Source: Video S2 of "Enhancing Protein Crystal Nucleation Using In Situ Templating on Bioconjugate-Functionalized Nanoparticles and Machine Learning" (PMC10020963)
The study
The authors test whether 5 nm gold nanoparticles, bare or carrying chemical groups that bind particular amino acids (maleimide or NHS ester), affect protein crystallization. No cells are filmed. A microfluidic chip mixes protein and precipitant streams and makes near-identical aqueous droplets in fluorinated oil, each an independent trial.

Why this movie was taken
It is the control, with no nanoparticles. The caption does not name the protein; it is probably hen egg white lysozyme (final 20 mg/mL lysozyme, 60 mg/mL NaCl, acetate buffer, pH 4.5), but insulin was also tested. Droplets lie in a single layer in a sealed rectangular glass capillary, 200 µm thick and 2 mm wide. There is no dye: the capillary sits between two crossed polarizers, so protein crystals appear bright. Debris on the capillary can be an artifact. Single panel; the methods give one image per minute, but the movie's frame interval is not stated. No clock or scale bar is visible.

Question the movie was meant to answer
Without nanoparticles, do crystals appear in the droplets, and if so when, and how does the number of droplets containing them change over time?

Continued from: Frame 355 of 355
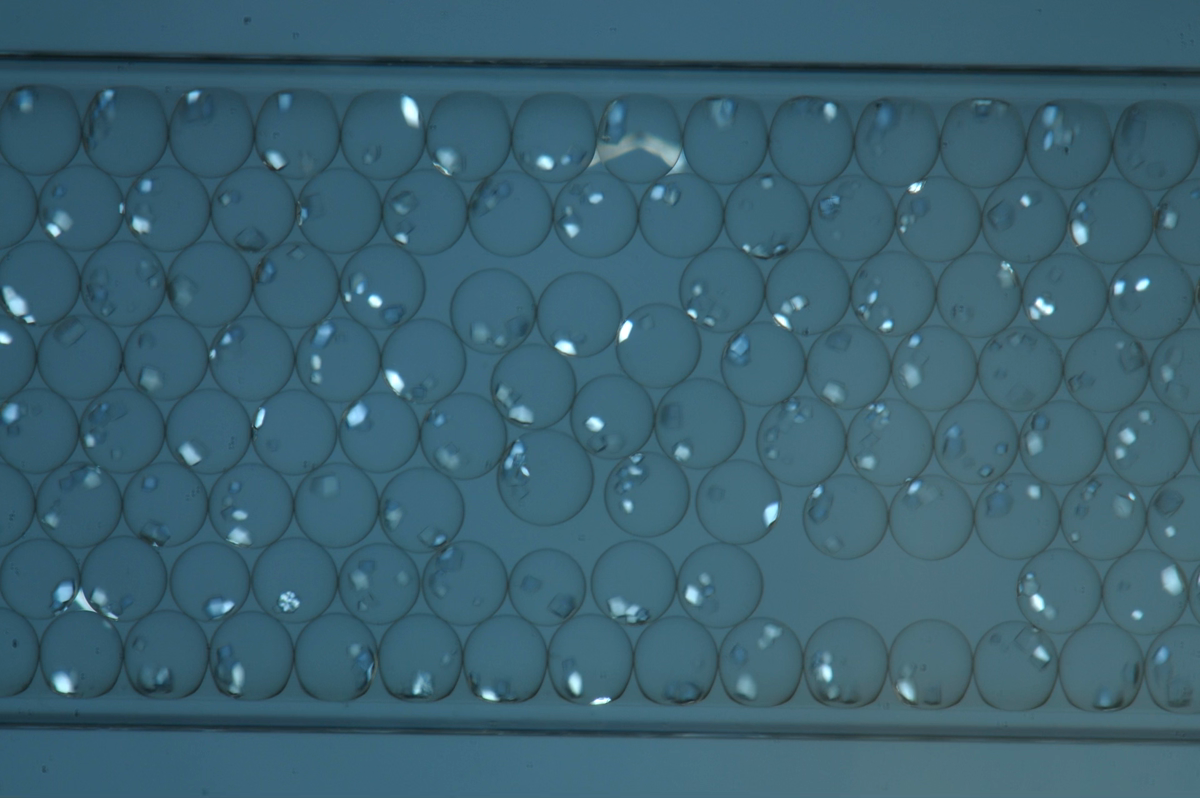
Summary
Each droplet is a separate supersaturated protein solution, probably lysozyme. Its molecules must first assemble by chance into an ordered nucleus, which then grows by taking up dissolved protein. Crystals become visible because their lattice is birefringent, though some look dark at first.

No crystal is detectable through frame 52. Two emerge between about frames 82 and 90 and travel with their droplets. Of about 105 droplets largely in view, at least four are positive at frame 137 and about sixteen at frame 156. Crystallisation then surges, to about half at frame 190, roughly 65 to 80 droplets at frame 210, all but one at frame 255 and all by frame 300. Crystals keep growing after that, but more and more slowly: total bright crystal area rises by about two fifths from frame 255 to 300, a tenth more by frame 332 and then only a few percent, as expected near the solubility limit. Droplets do not visibly merge, supporting separate trials. If frames are one minute apart, which is unconfirmed, crystals appear after about 1.4 hours, half the droplets are positive near 3.2 hours, and nearly all by about 4.2 hours.

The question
Yes: protein crystallises without nanoparticles, after a long lag. Frames 1 to 52 show none, frames 82 to 97 the first two, frames 156 to 255 the steep rise, and frames 255 to 355 a plateau at essentially every droplet.

The movie answers clearly whether crystals form and how the count changes, but only partly when. Elapsed time is uncertain, detection lags nucleation, faint bodies make mid-movie counts approximate, and some droplets leave the field early. Two fixed bright bodies are debris and are excluded. Brightness alone does not identify the protein, although sodium chloride crystals are optically isotropic and should stay dark. In the companion movie with NHS-functionalised gold, bodies appear within its first ten frames, but the time before filming is not stated, so this comparison alone does not prove an effect of gold.

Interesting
1. The chance that a clear droplet becomes positive rises from well under 0.1% per frame before frame 97 to roughly 1 to 2% between frames 156 and 210 and about 8% after frame 210. Variable growth delays before detection, or a rising nucleation rate through cooling or water loss, could explain this. Mean droplet radius changes by less than about 1% from frame 130 to 300, so any water loss is small. The rise is fairly certain, its cause unknown. Logging temperature and using higher magnification would help.

2. At frame 156, when only about 15% of droplets are positive, about five of sixteen positives already hold several bodies, whereas independent nucleation at one uniform rate would give about one. Positive droplets also touch each other about twice as often as random placement predicts, an excess that is weak by frame 190. Secondary nucleation or small differences between droplets could contribute; I am moderately confident of the excess of multiples, less of the clustering. Filtered protein, seeded droplets and a record of droplet order could test it.

3. The first crystal cluster becomes a multi-lobed rosette that grows to about 55 µm by frame 170, then almost stops and gains no clear companion, unlike its neighbours' compact crystals. It may be intergrown crystals from one disordered nucleus or impurity, in a droplet depleted early. This is one example, so confidence is low. Repeats scoring early-crystal shape, plus diffraction, could test it.

